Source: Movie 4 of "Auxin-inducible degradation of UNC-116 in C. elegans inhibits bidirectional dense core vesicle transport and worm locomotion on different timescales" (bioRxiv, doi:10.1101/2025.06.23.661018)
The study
The authors tag the endogenous UNC-116 with an auxin-inducible degron, unc-116(deg), so that worms expressing the plant protein TIR1 should degrade it when given synthetic auxin (K-NAA). They examine vesicle transport in a neuron and whole-worm locomotion.

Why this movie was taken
It is part of the swimming (thrashing) assay in M9 buffer, comparing two TIR1 strains. Day 1 adults were grown with (+, red label) or without (-, blue label) K-NAA for 24 hours. Top row: unc-116(deg);sTIR1, TIR1 in somatic tissues (apparently the strain the text calls uTIR1, ubiquitous). Bottom row: unc-116(deg);nTIR1, TIR1 in neurons only. Left column: no K-NAA; right column: K-NAA. Images are binary masks, with worms black on white; there is no fluorescent marker. The wrmTrck plugin gives each tracked worm a number, followed by b = its running count of body bends. 500 frames at about 16.6 per second; printed clock (min:s) 00:00 to 00:29. Blue scale bar 1 mm.

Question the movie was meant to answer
How do the worms swim in each of the four conditions, and does K-NAA treatment make a difference in either TIR1 strain?

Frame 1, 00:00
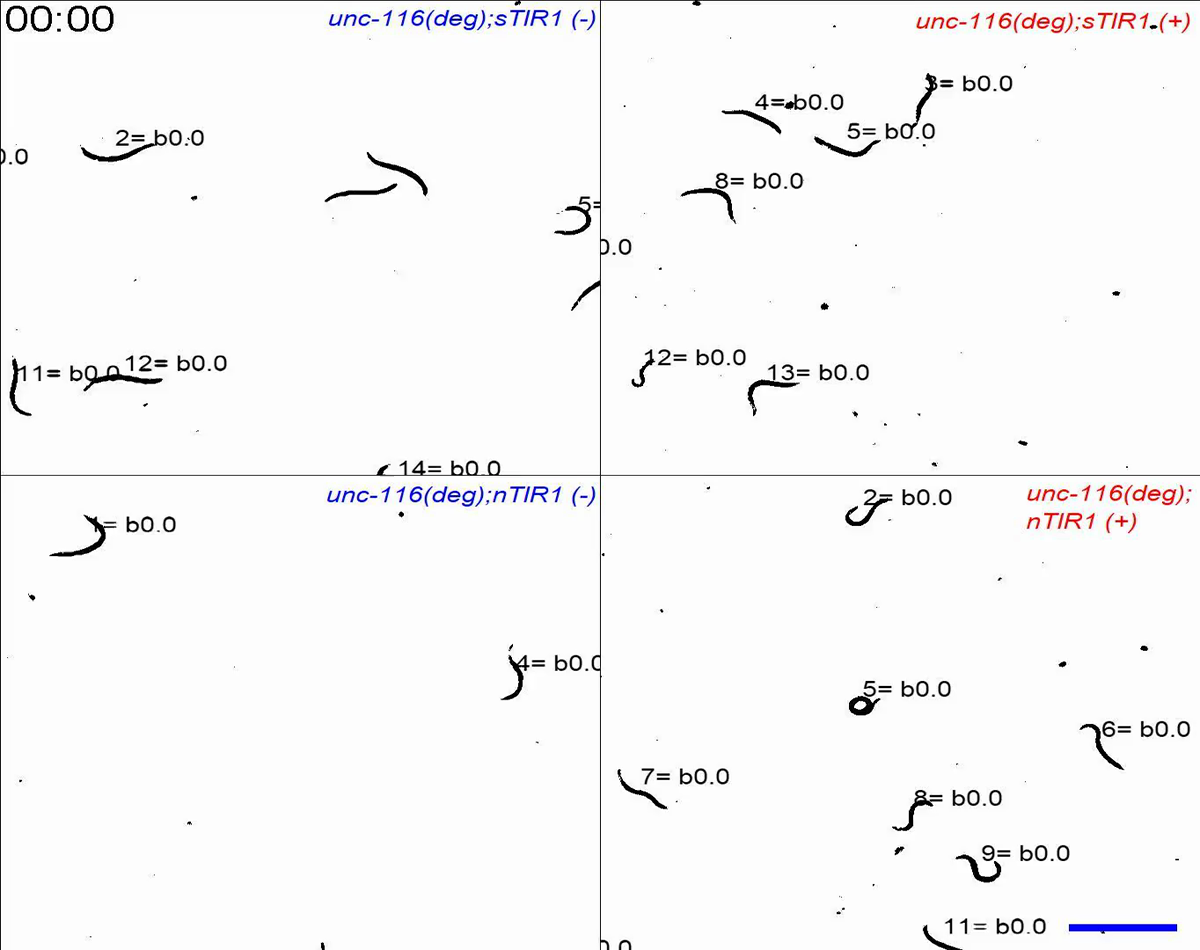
Each worm here is a neuromuscular machine. Excitatory cholinergic motor neurons contract body-wall muscle on one side while GABA neurons relax the opposite side, and alternating this dorsally and ventrally throws the body into bends. In liquid, wild-type adults typically make about one to two full thrash cycles per second, with C-shaped postures. The circuit depends on long axons supplied from distant cell bodies, and kinesin-1, with UNC-116 as its heavy chain, carries cargo along their microtubules. K-NAA should let TIR1 direct the tagged motor to the proteasome, in all somatic tissues (sTIR1) or only in neurons (nTIR1). If neuronal loss alone matches somatic loss, the defect lies mainly in neurons; the untreated worms control for the tag and for TIR1.

Treatment is already 24 hours old, so any deficit should be established rather than developing on film. All readable bend counts are zero, and one frame cannot show motion. Untreated worms hold mostly smooth arcs or shallow waves. Treated sTIR1 worms are also mostly gently bent, some with a sharper hook, whereas several treated nTIR1 worms are tightly curved, worm 5 closed into a ring and worm 9 S-shaped. That may hint at poorly coordinated bending, but a normal swimmer could pass briefly through a deep bend.

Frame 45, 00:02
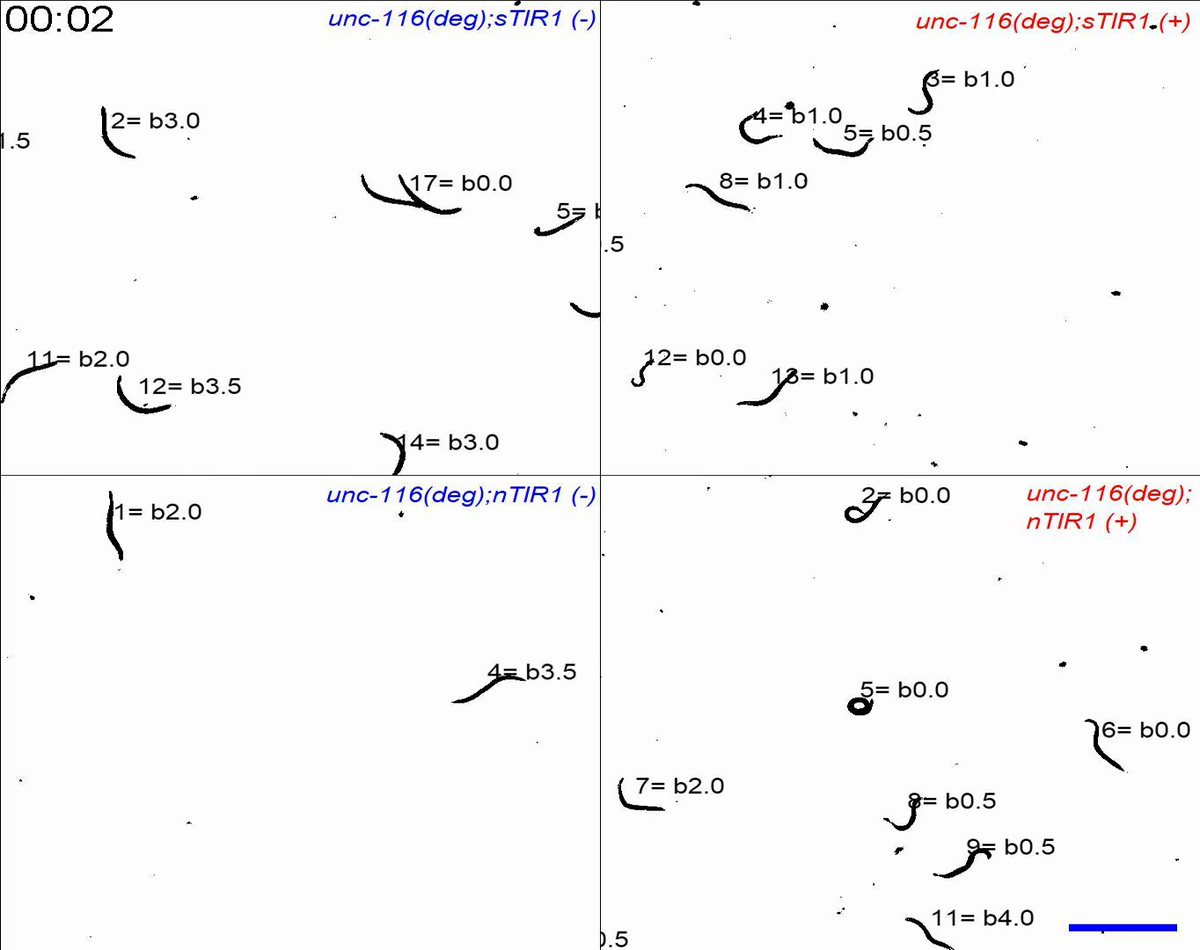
Untreated worms of both strains are thrashing rhythmically, so dorsal and ventral motor output still alternates with the tagged motor and TIR1 present. In under three seconds their readable counts reach 2.0-3.5, and sTIR1 worm 12 flips its C-bend from side to side at about 1.3 cycles per second.

Treated worms mostly swim more slowly. Larger sTIR1 worms reach only 0.5-1.0, still reshaping but slowly; small worm 12, less than 0.4 mm long, is motionless and cannot be judged as a swimmer. In treated nTIR1, worm 5 stays ringed, worm 2 tightens from a hook into a loop and worm 6 only slowly relaxes a hooked end, whereas worm 7 reaches 2.0. Worm 11's 4.0 is less certain because its body is cut by the field edge.

Deep coiling alone is not the defect: untreated sTIR1 worm 2 curls almost into a ring and reopens within about half a second. Treated nTIR1 worm 9 also closes into a ring, but takes about a second to unwind into an S. Motor neurons short of kinesin-1 cargo probably alternate muscle drive poorly, though the masks cannot separate sustained contraction from inactivity. Slowing with neuronal TIR1 favours a neuronal origin.

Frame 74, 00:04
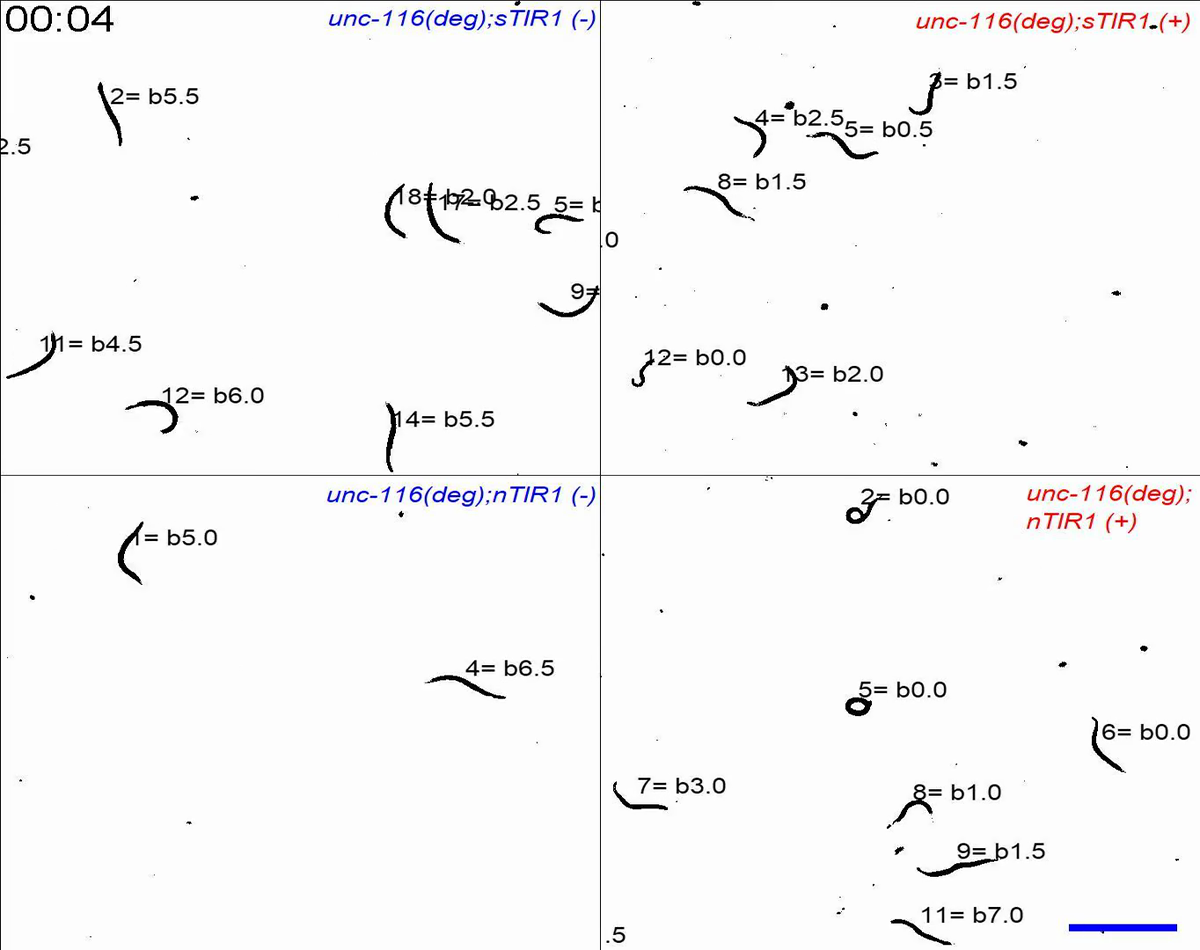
The untreated motor circuit runs as a steady oscillator: nTIR1 worm 1 reverses its C-bend about every 0.3 s, each reversal adding 0.5 to its count. Over roughly 1.7 s both untreated nTIR1 worms gain 3.0, and most readable sTIR1 controls gain 2.5, or about 1.5-1.8 full cycles per second.

Treated sTIR1 worms gain only 0-1.5. Worm 5 adds nothing yet still changes shape, so its motor output is weak or one-sided rather than absent; small worm 12 remains motionless. In treated nTIR1, worms 2 and 5 remain looped, worm 6 gains nothing, and worms 7-9 add just 0.5-1.0. Worm 8 reverses its bend, then holds the new arch for about a second, so the switch between sides still works but comes late. Weakened synaptic drive, probably from poor axonal supply, could explain this. Worm 11 gains 3.0, suggesting variable penetrance, but its position at the field edge makes that count unreliable.

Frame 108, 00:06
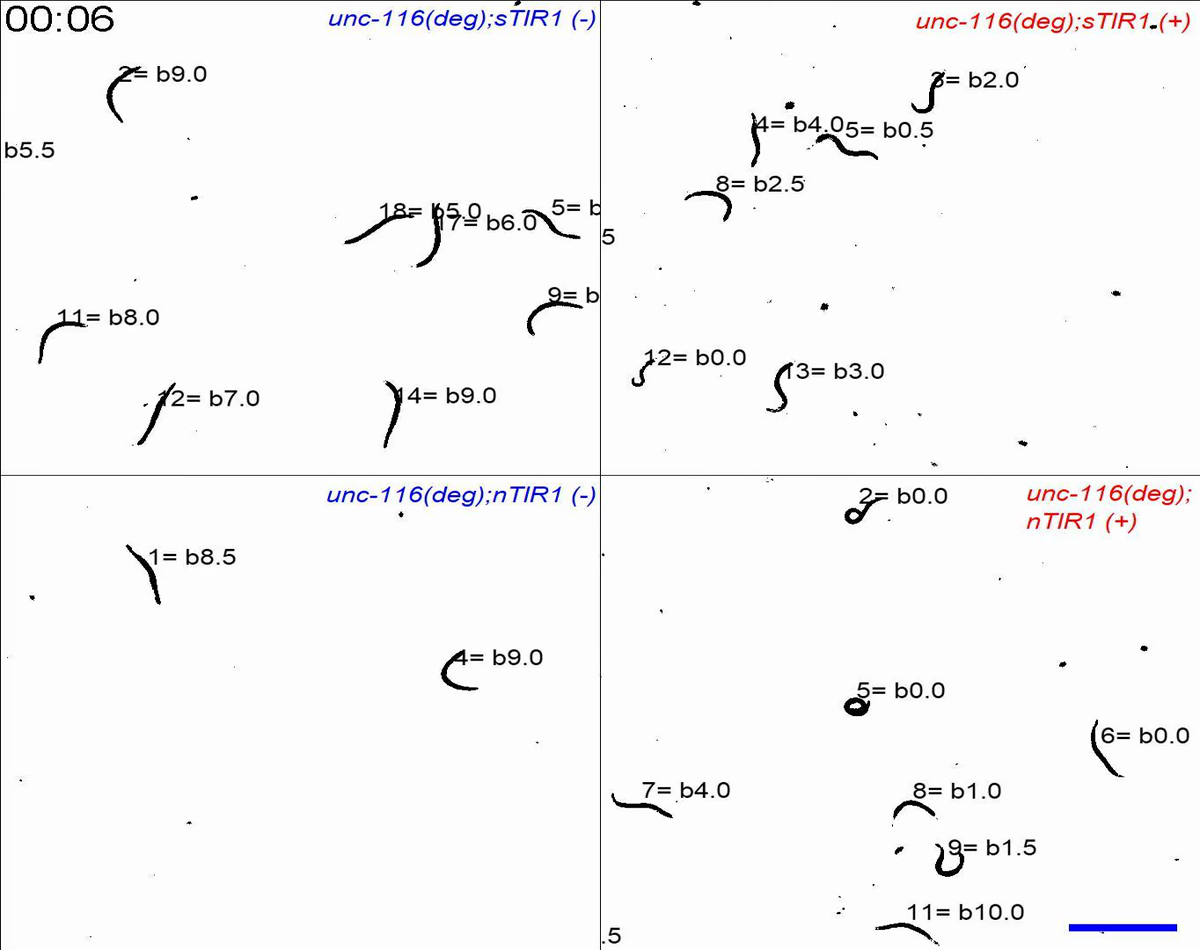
The gap between conditions lies mostly in how long a worm stays bent to one side. Untreated motor circuits keep reversing: sTIR1 worms 2, 11, 14 and 17 and nTIR1 worm 1 each gain 3.5 in about two seconds, roughly 1.7 cycles per second.

Untreated sTIR1 worm 12 is the exception. It curls into a spiral, uncoils, but stays bent to the same side for well over a second, gaining only 1.0. Deep coils and pauses therefore occur without K-NAA, perhaps as reorienting turns, but this one resolves.

Treated sTIR1 worms gain 0-1.5. In treated nTIR1, worms 2 and 5 remain looped, and worm 8 keeps its arch on one side throughout while its depth changes. Worm 9 slowly tightens from a shallow wave into a U without adding a count, so its muscle can still bend the body deeply, and zero counts need not mean paralysis. This fits slow or mistimed motor-neuron drive. Edge-cut worm 11 again gains 3.0.

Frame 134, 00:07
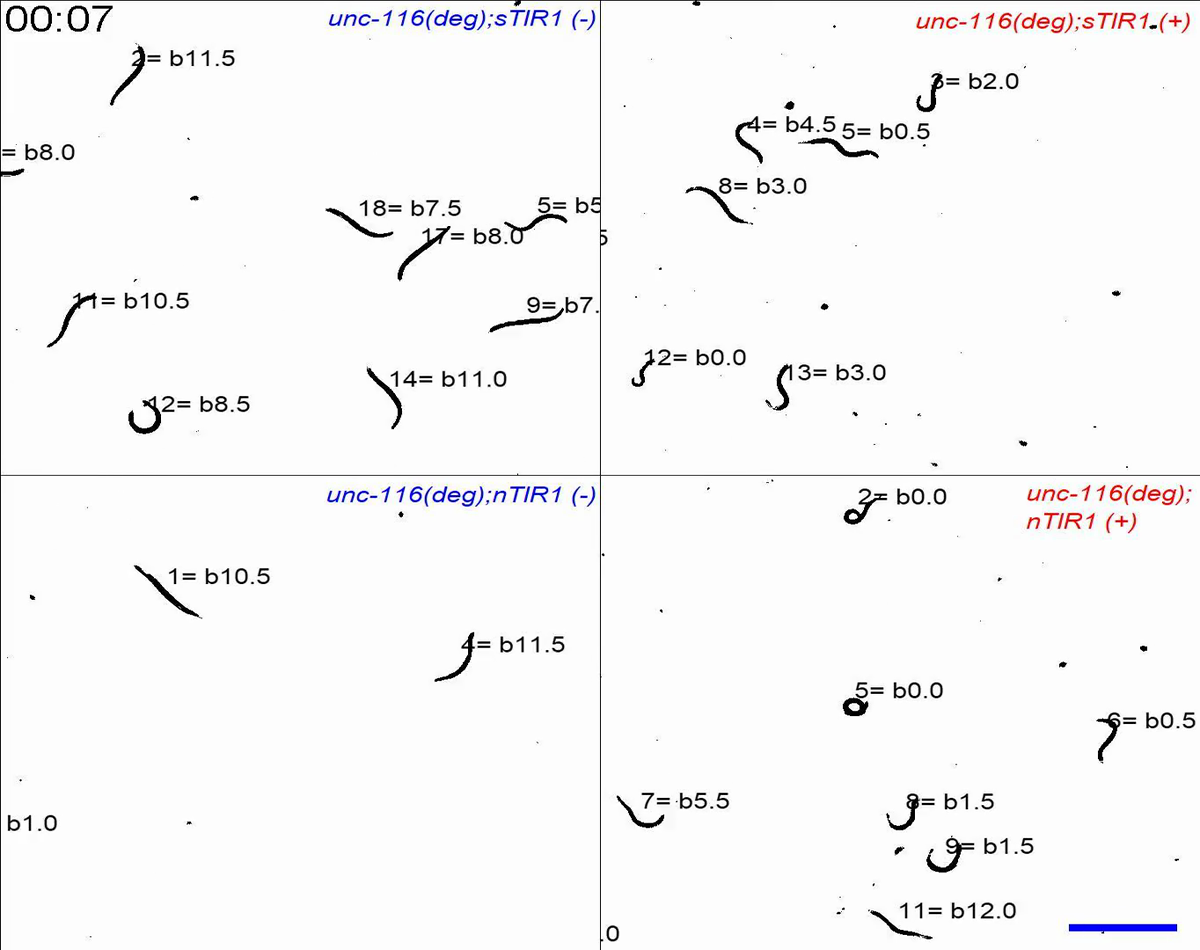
In treated nTIR1 worms, the switch between dorsal and ventral bending is slow rather than absent. Worm 8 finally reverses its arch, one end first and the rest following through an S shape, over most of a second; a typical control reversal takes about 0.3 s. Worm 6, still at zero until now, adds its first 0.5 and hooks one end, so it is not paralysed. In other work, motor neurons pass bending along the body using proprioceptive feedback; weak synaptic output after kinesin-1 loss would probably slow that relay. Worms 2 and 5 stay looped, and worm 9 tightens its U almost into a ring before it starts to reopen, yet worm 7 gains 1.5.

Treated sTIR1 worms add only 0-0.5 in about 1.5 s, versus 2.0-2.5 in most readable controls. Controls still vary: sTIR1 worm 12 alternates, then curls into a near-ring again, and nTIR1 worm 1 rests almost straight for about half a second. A brief pause or coil is therefore not itself a defect; persistent slowness is the stronger evidence.

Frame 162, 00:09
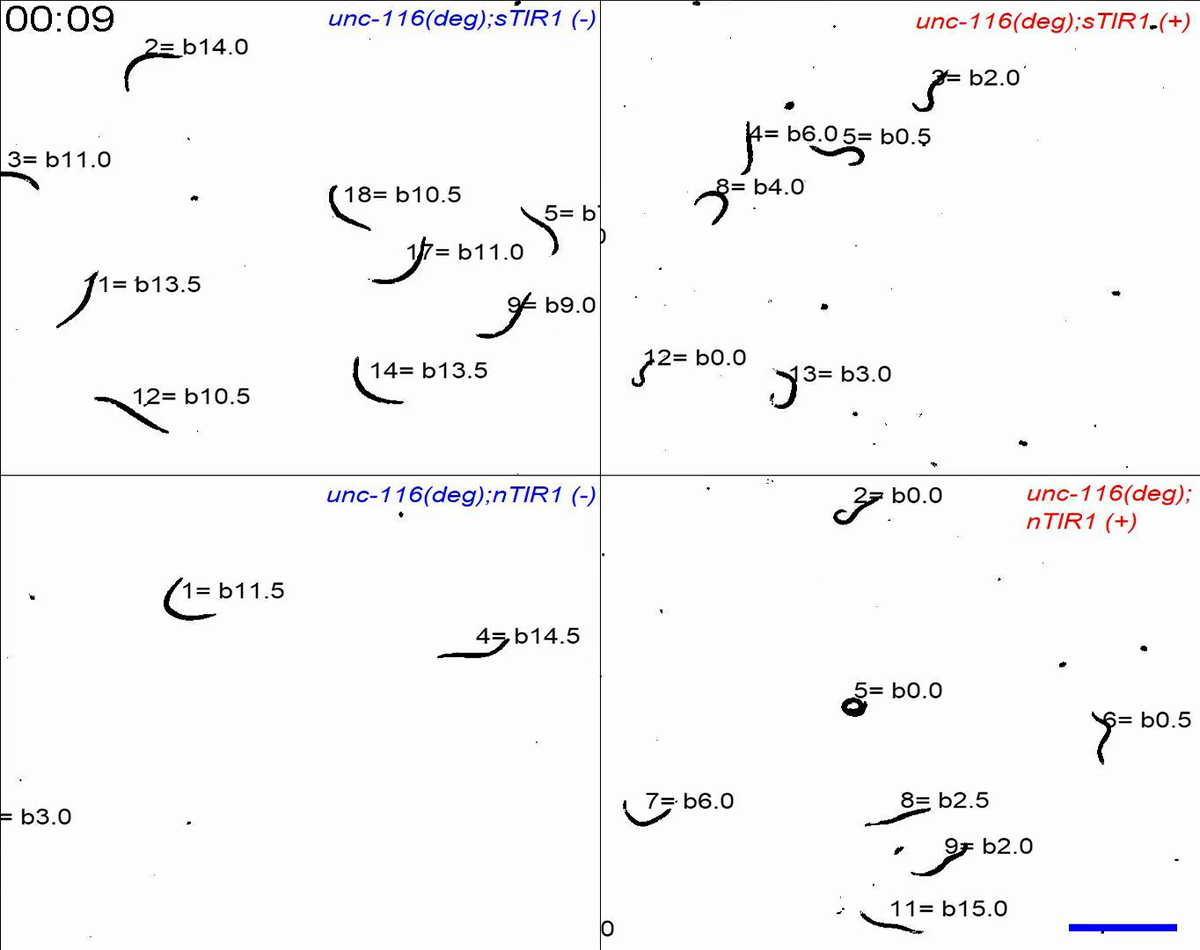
In treated nTIR1 worms, even deep bends can be released, only slowly. Worm 2, looped in the views so far, opens to a hook, and worm 9 takes over a second to unfold its U into an S, adding just 0.5. By contrast, untreated sTIR1 worm 12 springs from a near-ring to almost straight within about 0.3 s, then alternates and gains 2.0. The treated muscle is therefore not locked; the drive that relaxes one side and contracts the other probably arrives weakly or late. Worm 5 alone stays closed.

Treated sTIR1 worms 3, 5, 12 and 13 gain nothing, though 5 and 13 slowly deepen a bend at one end; worms 4 and 8 gain 1.0-1.5, against 2.5-3.0 in most controls. Untreated nTIR1 worm 1 gains only 1.0, showing that controls also slow down.

Treated nTIR1 worm 11's body now looks whole and keeps changing shape, so its 3.0 gain is more credible than I suggested, perhaps reflecting incomplete motor loss.

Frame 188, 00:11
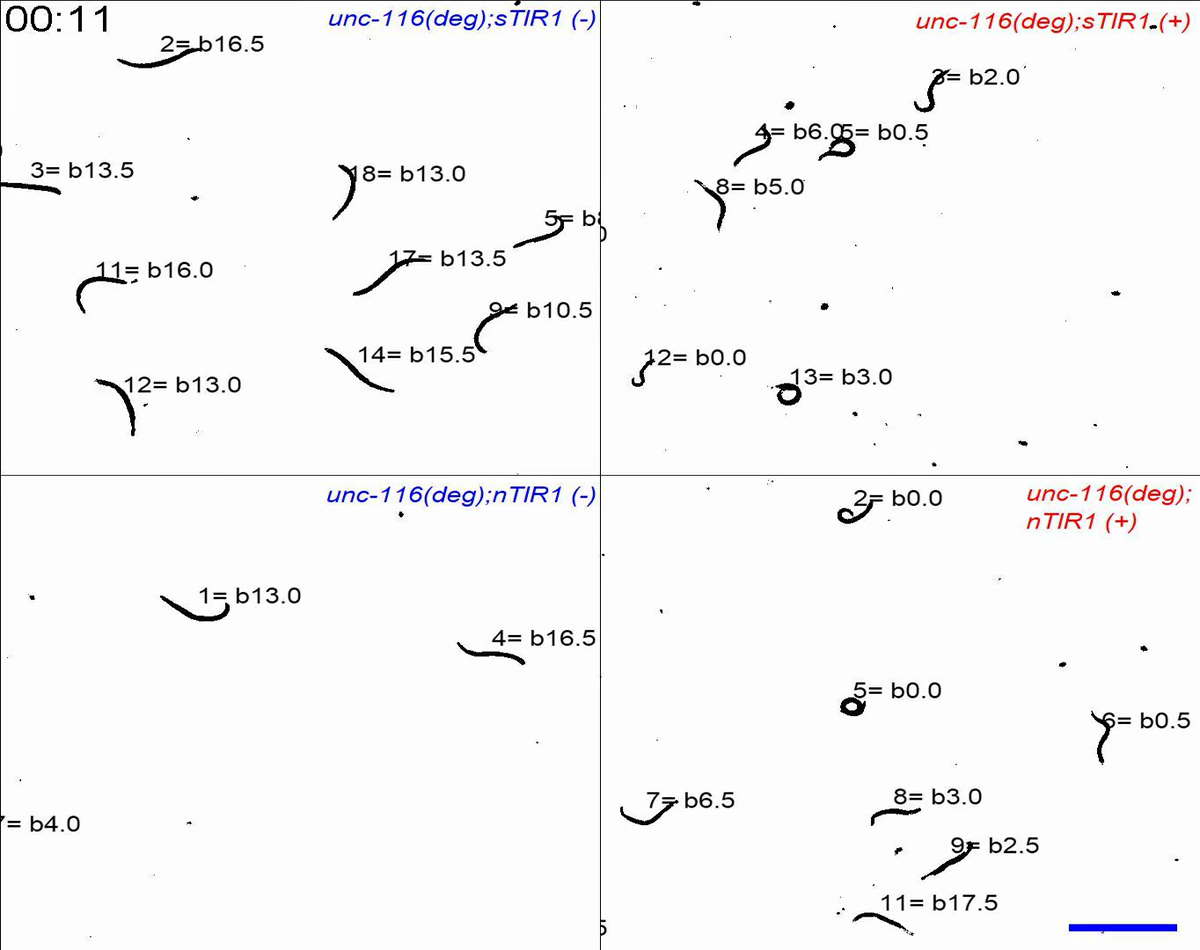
Treated sTIR1 worms can still contract body-wall muscle strongly, but most do not go on to reverse the bend. Worm 13 tightens from a hooked C into a closed ring over about 1.5 s, and worm 5 curls one end into a loop, neither adding a count. Tight coiling is therefore not confined to the nTIR1 strain, as the first frame hinted. Untreated sTIR1 worm 5 also curls almost shut but reopens into a shallow wave within about 0.3 s, so the contrast is again in release.

In other work, worms with a faulty vesicular acetylcholine transporter (unc-17) coil strongly and move little (PMC8664489), so unbalanced motor-neuron output is a plausible cause, though muscle loses UNC-116 as well in this strain.

Most sTIR1 controls gain 2.0-2.5; worm 9 gains only 1.5 after holding a C. Treated sTIR1 worm 8 gains 1.0, the others nothing. Treated nTIR1 worms gain 0-0.5, except worm 11, which matches controls at 2.5. Worm 2's opening did not last: its hook has curled tighter again, while worm 9 straightens.

